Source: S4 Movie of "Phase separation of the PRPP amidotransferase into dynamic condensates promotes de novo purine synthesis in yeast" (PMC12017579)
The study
The authors study Ade4, the budding yeast PRPP amidotransferase, the rate-limiting enzyme of de novo purine synthesis. They image where the protein is in living Saccharomyces cerevisiae cells and test how this depends on purine bases outside the cell, and on other factors.

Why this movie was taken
It is part of the basic description of Ade4 in cells. Ade4 is tagged at its C terminus with the monomeric green fluorescent protein mNeonGreen (Ade4-mNG). Cells were grown without adenine, and 0.02 mg/mL adenine was added at t = 0 min. Single panel. The colours are not explained in the caption: magenta is probably Ade4-mNG and cyan probably a transmitted-light view showing the cell edges. By default the paper shows maximum projections of 11 z-sections 0.5 µm apart; this is not restated for this movie. There are 12 frames, with a printed clock in minutes running from -3 to 19, so about 2 min apart if evenly spaced. Scale bar 5 µm. Separate control movies received water instead of adenine.

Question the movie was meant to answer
Does the distribution of Ade4 inside cells change after adenine is added, and if so, how and how soon?

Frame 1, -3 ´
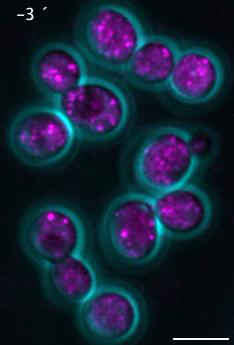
These budding yeast have no adenine in the medium, so they must build purines from scratch. Ade4 makes the committed step, using glutamine to convert PRPP into phosphoribosylamine, which later enzymes turn into IMP and then AMP and GMP. In other work, purine nucleotides feed back to inhibit this enzyme, while imported adenine can be salvaged directly to AMP by Apt1, using PRPP as well. Adding adenine should therefore reduce the need for Ade4, and the experiment asks whether the enzyme's location changes along with that demand.

Three minutes before the addition, Ade4-mNG (presumably the fluorescent signal inside the transmitted-light cell outlines) is split between two pools. Part is spread through the cytoplasm, and part is concentrated in small bright puncta, several in most cells. Cells differ: some hold a few intense puncta, whereas the lowest cell is nearly diffuse with only faint grains. In one large cell, the puncta lie around a dim central region, probably a vacuole that excludes the enzyme. A small bud is attached to one mother, consistent with growth.

The puncta are probably Ade4 assemblies, but one frame cannot show whether they are active, storage or inactive forms, or how stable they are.

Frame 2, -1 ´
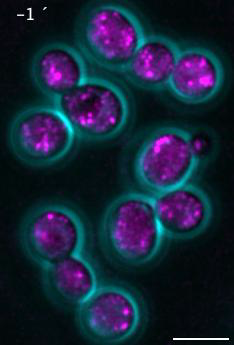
Still without adenine, the cells keep Ade4 in both pools, puncta and diffuse cytoplasm, but the puncta do not stay put. Within two minutes almost every cell has a new arrangement. In the large cell, several puncta now cluster on one side of the dim, probably vacuolar region, which still excludes the enzyme. The budding mother has a bright row near its edge, and its bud now holds a distinct punctum.

The lowest cell, nearly diffuse before, now has a few bright puncta, while the larger cell of the lower touching pair has lost its brightest one. The earlier contrast between cells was therefore at least partly momentary.

Movement alone could account for much of this. In the study's recording at one frame per second, in a single focal plane, the punctate pattern is almost unrecognizable after two to three seconds. Puncta can therefore cross these cells many times between frames here. Some may also assemble, dissolve or fuse, which two-minute spacing cannot show. This reshuffling is the baseline: after adenine, only a shared loss or gain of puncta across cells would count as a response.

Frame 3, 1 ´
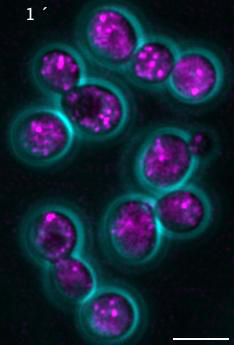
One minute after adenine is added, the cells still keep Ade4 in puncta, with no loss or gain shared across them. The changes run in opposite directions. The small middle cell of the upper chain now has about eight well-separated bright puncta, while its right-hand neighbour looks more diffuse with two or three left, and the budding mother no longer has the bright row near its edge. In the large cell, the puncta have shifted around the dim, probably vacuolar region. This is about as much rearrangement as occurred before the addition, so it does not count as a response.

The assemblies therefore do not dissolve the instant adenine arrives. A short lag would make sense: in yeast, adenine enters through the permease Fcy2 [PMC6356901] and Apt1 then converts it to AMP, so if Ade4 responds to purine nucleotides rather than to adenine itself, those pools must first rise. The added adenine must also mix through the medium to reach the cells. One frame cannot exclude a small early loss hidden within this cell-to-cell variation.

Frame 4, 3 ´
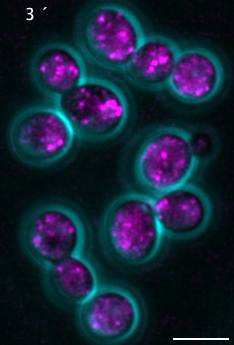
Three minutes into adenine, the cells still hold Ade4 in puncta, so any purine signal has not yet dissolved the assemblies. The changes remain local and opposed. The large cell has gathered much of its Ade4 into one bright, lumpy patch at the side away from its small neighbour, leaving only scattered puncta elsewhere. The uppermost cell has gained bright puncta near its contact with the next cell, whereas the lowest cell has lost its sharpest ones and the small bud has lost its distinct punctum.

The patch in the large cell is probably several puncta crowded into cytoplasm beside the vacuole. They might also be fusing or growing, but at this resolution touching and merged assemblies look alike. The bud's punctum may have dissolved or moved through the neck into the mother.

A lag of at least three minutes fits a response that waits for adenine uptake and salvage to raise nucleotide pools, but it equally fits no response so far.

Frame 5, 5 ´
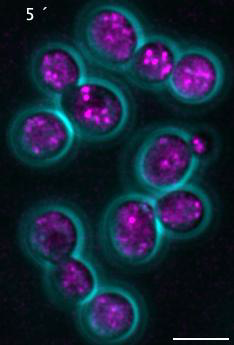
Five minutes into adenine, the cells on balance still keep their Ade4 assemblies: bright puncta cover about 8% of cell area, within the range seen before and just after the addition. The top cell of the lower chain has faded to a grainy haze, the uppermost cell has lost the puncta near its contact with the next cell but keeps others, and the cell below and left of the large one has weaker puncta. In contrast, the small middle cell of the upper chain holds about five sharp, intense puncta, both cells of the lower touching pair have brighter ones than two minutes ago, and the bud again has bright ones.

The large cell's patch is gone, replaced by separate puncta along one side of its probably vacuolar dark region and a pair near its small neighbour. This favours reversible crowding over lasting fusion, though disassembly and reassembly could look similar.

If the fading is real, cells may differ in how fast they take up adenine and raise their nucleotides. Gains and losses are still roughly balanced across cells, however, so this frame alone does not show a response.

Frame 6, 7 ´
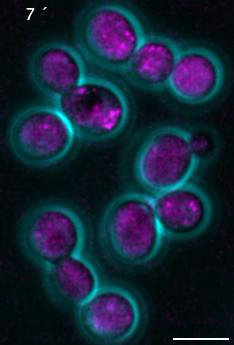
Between five and seven minutes after adenine arrives, most cells disperse their Ade4 assemblies into the cytoplasm. This is the first shared loss, well beyond the earlier back-and-forth: bright puncta shrink from about 8% to 2% of cell area. The small middle cell of the upper chain trades its sharp puncta for weak grains, and its right-hand neighbour is now almost uniform. The budding mother, its bud and the larger cell of the lower touching pair have also lost their bright puncta.

Diffuse Ade4-mNG remains about as strong as before, so the enzyme is probably released from the assemblies rather than degraded. Bleaching alone would dim puncta and cytoplasm together.

In the study's two water-control recordings, cells keep their puncta over the same minutes, so the loss is attributable to adenine rather than to the addition or imaging. The lag fits adenine uptake and salvage, with rising purine nucleotides, or PRPP consumed by Apt1, destabilizing the assemblies; the movie cannot tell which. Cells respond unevenly: the large cell still holds a bright patch beside its probable vacuole, and the uppermost cell and the smaller cell of the lower touching pair keep some puncta.

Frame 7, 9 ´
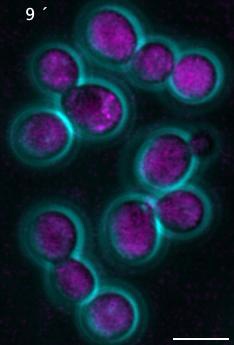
Ade4 assembly has now collapsed in nearly every cell, two minutes after the first shared loss. The cells that lagged have caught up: the uppermost cell, the small middle cell of its chain and the smaller cell of the lower touching pair have lost their remaining puncta, leaving Ade4 almost evenly spread. No cell has clearly regained bright puncta. Movement alone could not hide them in so many cells at once, so the assemblies have most likely dissolved rather than moved. Whether adenine blocks new assembly, speeds disassembly or does both cannot be told from the loss itself.

The large cell is following the same course late. Its bright patch has shrunk to a few smaller puncta in hazy cytoplasm beside the probable vacuole, and the puncta near its small neighbour are gone. It may raise its nucleotides more slowly, or simply have had more assembled enzyme to dissolve.

Diffuse signal stays strong, again favouring release over degradation.

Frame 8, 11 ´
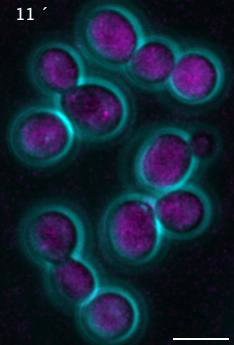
The large cell, the last holdout, now disperses nearly all its remaining Ade4 assemblies: the puncta beside its probable vacuole have dwindled to one distinct punctum in hazy cytoplasm. The other cells stay diffuse, and no cell has rebuilt bright puncta. Most cells have therefore kept Ade4 dispersed for about four minutes, which supports a sustained shift in the balance from assembly toward disassembly, rather than another fluctuation.

The large cell's cytoplasm does not brighten as its puncta vanish, so this cell alone cannot prove release; enzyme from a few small puncta would be diluted through a large volume. Diffuse Ade4-mNG is also about an eighth dimmer on average than two minutes ago, even in cells that had no puncta left to lose. That points to focus or bleaching, although some loss of enzyme cannot be excluded. The large cell's probable vacuole stays dark, giving no sign that Ade4 is delivered there, although an acidic lumen could dim mNeonGreen. Dispersal also does not reveal whether the freed enzyme is more or less active.

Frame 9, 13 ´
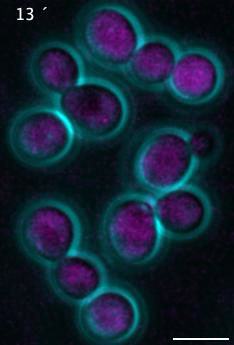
The cells hold Ade4 in its dispersed state, and the large cell has almost finished joining them: its last distinct punctum has faded to a weak speck beside the probable vacuole. No cell has rebuilt bright puncta. Most cells have now gone about six minutes without them, whereas before adenine almost every cell showed some in every frame, so whatever signal disperses Ade4 is probably still present.

The upper two cells of the lower chain have shifted position together, and their diffuse Ade4 looks slightly patchier. This probably reflects a changed tilt relative to the focal planes and dim organelles excluding the enzyme, not renewed assembly, since no sharp puncta formed. These two brighten while most other cells dim a little further, as expected if focus contributes to the measured brightness.

Diffuse Ade4-mNG persists in every cell, so bulk degradation is still unlikely, though modest loss or bleaching cannot be excluded.

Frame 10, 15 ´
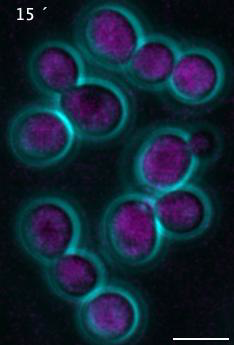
Every cell now holds Ade4 in its dispersed state: the large cell has lost even the weak speck beside its probable vacuole, and no cell has rebuilt a punctum. Dispersal therefore began as a shared loss between five and seven minutes, was nearly general by nine, and took until about fifteen in the slowest cell. That spread suggests a common trigger reached at different times, or different amounts of assembly to dissolve, but the movie does not measure either.

The top cell of the lower chain has a faintly dim centre surrounded by diffuse enzyme, as it did more clearly at one minute, when its puncta ringed a dim interior. This is probably a vacuole excluding Ade4, as in the large cell; the upper two cells of this chain have also moved slightly again. It supports reading their earlier patchiness as organelle exclusion rather than reassembly.

Diffuse Ade4-mNG persists throughout, so the enzyme remains in the cytoplasm, where it could reassemble if purines ran short; this movie does not test that.

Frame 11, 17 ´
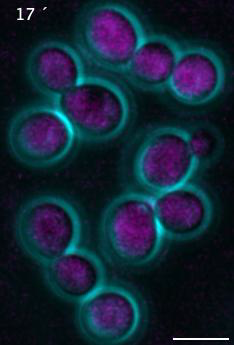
The cells keep Ade4 dispersed, with no visible change in state over these two minutes. Most have now gone about ten minutes without a bright punctum, whereas before adenine almost every cell showed some in every frame, so the dispersed state is stable on this timescale. This is probably because salvage of the added adenine keeps purine nucleotides high or PRPP low, although neither is measured here.

The large cell's cytoplasm looks slightly grainier around its probable vacuole, which still excludes the enzyme. These grains are weak and no stronger than the flicker between frames, so they do not show reassembly; very small assemblies below the resolution limit could nevertheless persist in any of the cells.

Mother and bud both retain diffuse Ade4, and signal has not fallen further across the cells. Dispersal therefore still looks like a change in the enzyme's organization, not its removal.

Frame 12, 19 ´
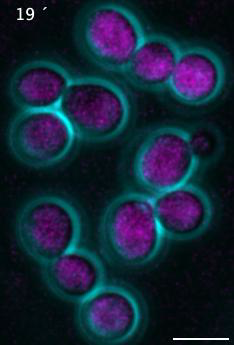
The cells still keep Ade4 dispersed at nineteen minutes, with no bright punctum rebuilt anywhere, so most have held this state for about twelve minutes. The large cell has a weak speck below its probable vacuole, but other cells now show similar or slightly brighter grains, such as the small middle cell of the upper chain near its right-hand neighbour. All are far weaker than the puncta before adenine, and the graininess rises as the whole field brightens, so it does not show reassembly, although tiny assemblies cannot be excluded.

Diffuse Ade4-mNG has recovered on average to its level at nine minutes. The dimming in between was therefore mostly an imaging change such as focus, not steady bleaching or loss of the enzyme.

The large cell's small neighbour has swung around their contact and now also touches the lower-left cell. Yeast cannot crawl, so it was probably moved by flow or by loosening of a mother–daughter attachment; a cell also swings round in one water control. Its Ade4 stays diffuse throughout.

Overall, Ade4 shifts from dynamic puncta to diffuse cytoplasmic enzyme after a lag of about five to seven minutes. That timing fits a metabolic signal downstream of adenine. Cells given only water keep their puncta through nineteen minutes, which supports adenine as the cause; enzyme activity was not measured.

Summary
Budding yeast without external adenine must build purines from scratch, and Ade4 catalyses the committed step. From -3 to 3 min, the cells kept Ade4-mNG both diffuse in the cytoplasm and in bright puncta. These puncta rearranged between frames, with gains and losses differing between cells. Adenine, added at 0 min, caused no immediate shared change. At 5 min a few cells had faded while others gained, and bright puncta still covered about 8% of cell area. By 7 min most cells had dispersed their assemblies (about 2%), and by 9 min nearly all had (under 1%). The large cell with a probable vacuole lagged, keeping a few puncta at 9 min and a weak speck at 13 min. From 15 to 19 min no cell rebuilt a bright punctum. Diffuse enzyme dimmed by about a fifth between 9 and 13 min but had recovered by 19 min, so dispersal is more likely than degradation. Known uptake of adenine and its salvage to AMP could explain the lag, through rising nucleotides or PRPP consumption, as could mixing of adenine into the medium; none was measured.

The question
Yes: Ade4 changes from puncta plus diffuse enzyme to almost entirely diffuse enzyme after adenine is added. The frames at -3 to 5 min show the punctate state, 7 min the first clear shared loss, and 9 min near-general dispersal; 11 to 19 min show completion in the slowest cell and persistence. The movie answers how and how soon clearly at this two-minute spacing, but for only twelve cells and one bud. In the study's two water controls, cells keep puncta over the same 19 min with no sustained decline, so the loss is attributable to adenine. The movie does not reveal enzyme activity, the triggering metabolite, or whether submicroscopic assemblies remain.

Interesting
1. Puncta rearrange completely between frames. The study's one-second recording shows that movement alone scrambles the pattern within about three seconds, so two-minute frames say little about assembly or turnover. Dispersal might need only a block on new assembly, if puncta normally exchange enzyme quickly, or active dismantling. Photobleaching single puncta, with fast 3D imaging around the moment of dispersal, would separate these.

2. Cells disperse Ade4 at different times, and the large cell is slowest by several minutes. The lag is clear, but it is one cell. It could reflect slower adenine uptake or salvage, more assembled enzyme, or crowding beside the vacuole. Tracking many cells with a vacuole marker, measured starting assembly and varied Fcy2 or Apt1 levels would separate these.

3. The bud keeps growing while Ade4 disperses. Its diameter rises by about a quarter, from roughly 2.0 to 2.5 µm over 22 minutes, while neighbouring unbudded cells keep their size. Losing the puncta therefore does not visibly halt growth, perhaps because salvaged adenine replaces the purines Ade4 would supply. It is one bud, and its outline depends somewhat on focus; longer imaging of many buds with adenine or water would test whether growth rate changes.

